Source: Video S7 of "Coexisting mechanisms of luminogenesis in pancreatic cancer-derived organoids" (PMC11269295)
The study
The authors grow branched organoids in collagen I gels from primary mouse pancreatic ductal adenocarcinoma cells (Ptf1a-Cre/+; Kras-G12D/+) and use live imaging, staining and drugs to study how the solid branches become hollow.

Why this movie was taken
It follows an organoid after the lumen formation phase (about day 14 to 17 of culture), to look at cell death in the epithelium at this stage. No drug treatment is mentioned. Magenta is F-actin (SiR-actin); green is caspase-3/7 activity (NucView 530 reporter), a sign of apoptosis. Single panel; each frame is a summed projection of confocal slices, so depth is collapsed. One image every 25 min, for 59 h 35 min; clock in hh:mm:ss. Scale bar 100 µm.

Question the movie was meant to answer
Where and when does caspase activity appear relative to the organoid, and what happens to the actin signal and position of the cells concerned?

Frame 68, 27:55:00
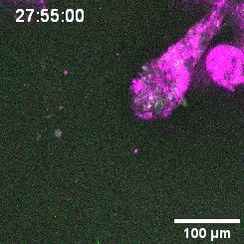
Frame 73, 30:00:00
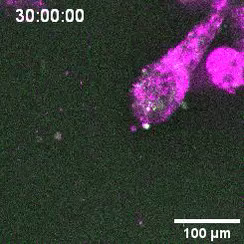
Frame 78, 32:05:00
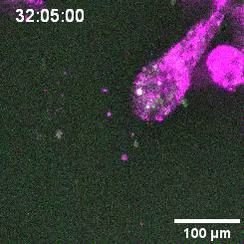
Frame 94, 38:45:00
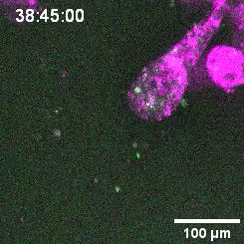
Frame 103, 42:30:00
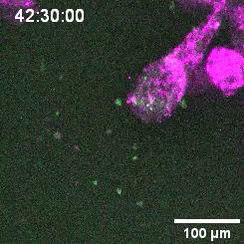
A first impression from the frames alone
Shed bodies from different exits stop along one arc, as if at a hidden barrier. Seen: the first corpse, the corpse expelled around 41:15, the late flank drifter (lodged by 56:40) and a caspase-positive point present from about 37:00 all stop at nearly the same distance from the bulb, spread over about 100 µm sideways. Other lodged bodies continue the arc below the tip, and much of the space inside it stays clear except for a short column just below the tip. Some smaller actin-positive bodies are seen farther out (for example 15:00 and 33:45). Distances are estimated from the contact sheets. Known: organoids can plastically remodel and degrade collagen. Inference: the bulb may sit in a loosened or fluid-filled zone with a denser rim that stops nucleus-sized bodies and lets fragments through. This would explain both burst transport and lodging, which uniform flow does not. Projection and the small number of bodies weaken the case.

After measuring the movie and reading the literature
Shed cell debris halts along one arc
In one pancreatic cancer organoid, cell debris pushed out of its wall travelled outward for hours, and 16 of 19 chosen resting places lay 113-170 µm from the organoid surface; the seven checked for depth shared one focal slice, and what stops the debris is unknown.

What cannot be settled comes first. The collagen was not imaged, depth is known at one time only, and one organoid shows this. Cause and mechanism are untested.

After its lumen has formed, this bulb sheds dying cells and fragments from its basal side. The first reader saw them come to rest along an arc, and the pixels bear this out. Of 19 hand-curated resting places, 16 lie 113-170 µm from the bulb surface; two sit under the tip and one lies at 218 µm. The spread (CV 0.28) is narrower than uniform stopping along the same directions (0.52; p=0.0005, or p=0.006 with neighbours merged). Two distant clusters left out of the list raise it to 0.31; two sparse clusters near the bulb would raise it to about 0.38, inside the null range. The arc is real to the eye, but its statistics depend on what counts as lodged. Of nine bodies followed, eight came to rest within one or two frames of a clear step; one moved on.

The projection hides depth, but the supplement helps. One confocal slice of this organoid in Fig. S1E matches frame 100: 11 of 11 testable points agree within 2 px, six of them independent of the scaling fit, and two moving bodies fit no neighbouring frame. Of 14 detections away from the bulb wall, 11 are matched in the slice, one by eye, two not. So seven resting places and two moving bodies share a slice in which the bulb is out of focus. Twelve resting places have no depth information, and slice thickness is not determined.

I infer that debris moves in a thin cleft or gel interface and jams where it ends. A fluid pocket with a denser rim is not excluded. Its claim that corpses are held while fragments pass is not supported: at least three small actin-only bodies stop on the arc. No edge appears in the brightfield slice or the background.

Living cells that stop on dying are a poor general explanation. One body turned caspase-positive two frames before stopping, but the first corpse was positive long before it moved, another was green through its fastest run, and one rested before turning green. Transport looks passive; its drive is unknown.

The arc is visible in Fig. 3E and S1E, but the passages I read do not describe it. The group's earlier paper has lasting collagen cages and retraction, not debris transport. Video S6, the only comparable movie, shows no outward shedding by eye. Reflection stacks with graded beads in several organoids would decide.

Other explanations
1) Finder's loosened collagen with a denser rim that sieves by size: about 20%. For: similar stopping distances, quick stops, plastic collagen cages in this system. Against: at least 3 small actin-only bodies stop on the arc; no collagen image; no background or brightfield edge. 
2) Blind ends of paths left by retracted branches: about 15%. For: the paper describes cells retracting through a path previously digested in collagen, seen with calyculin A; K and L passed the same point 46 frames apart; several bodies share the column under the tip. Against: no tunnels visible in the one brightfield slice. 
3) Self-moving cells that stop when caspase turns on: about 10%. For: B turns green at frame 80 and stops at 82; another slows after turning green at frame 89. Against: the first corpse was green at 10:25 (frame 26) and left at about frame 53; E was green through its fastest run; the (95,180) body sat still before turning green; F and M stayed actin-only through the frames measured. 
4) Sinking to a floor after drifting: about 5%. For: a shared slice. Against: an 8 µm cell in free medium should sink far faster than these hours-long runs allow (estimate, not measured). 
5) Chance, selection or tracking artefact for the even distance: about 5%; the stopping bodies are real, but the p value depends on site choice. 
6) Something not considered: about 5%.

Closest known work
Nearest opened: PMC11269295, the source (passages, Fig. 3, S1): same bodies and arc visible, basal elimination reported; left as new are the measured stopping distance, the speeds, the shared slice and the lack of selection for corpses. PMC9445099 (opened in passages): same organoids; lasting collagen cages, tip retraction, extrusion into the lumen; no outward debris transport or arc in the parts read. Search openings only, not opened: PMC8115695 (plastic collagen around mammary branches), PMC9110550 (collagen channels guiding or blocking living cancer cells), PMC10203339 (basal extrusion of pancreatic cancer cells in tissue); none speaks of corpses carried through gel.

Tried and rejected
Background step at the arc: none, weak evidence since the dyes may not report gel density. Circle fit: residuals up to 69 µm, so the shape is not a clean circle. Caspase onset as the stop signal: onset falls before, near or after the stop. Acceleration outward as a general rule: only 3 of 9 bodies, dropped. Two bodies lodging at (33,207): only L stayed, K moved on. Automatic linking made false joins (T1, T13, T16), so hand waypoints were used. Surface distances in a check are affected by the clock text in the mask; those used come from a check, except the two added distant sites, which lie far from the clock. Bulb shifts of up to about 5 px are small against the 85-px distances.

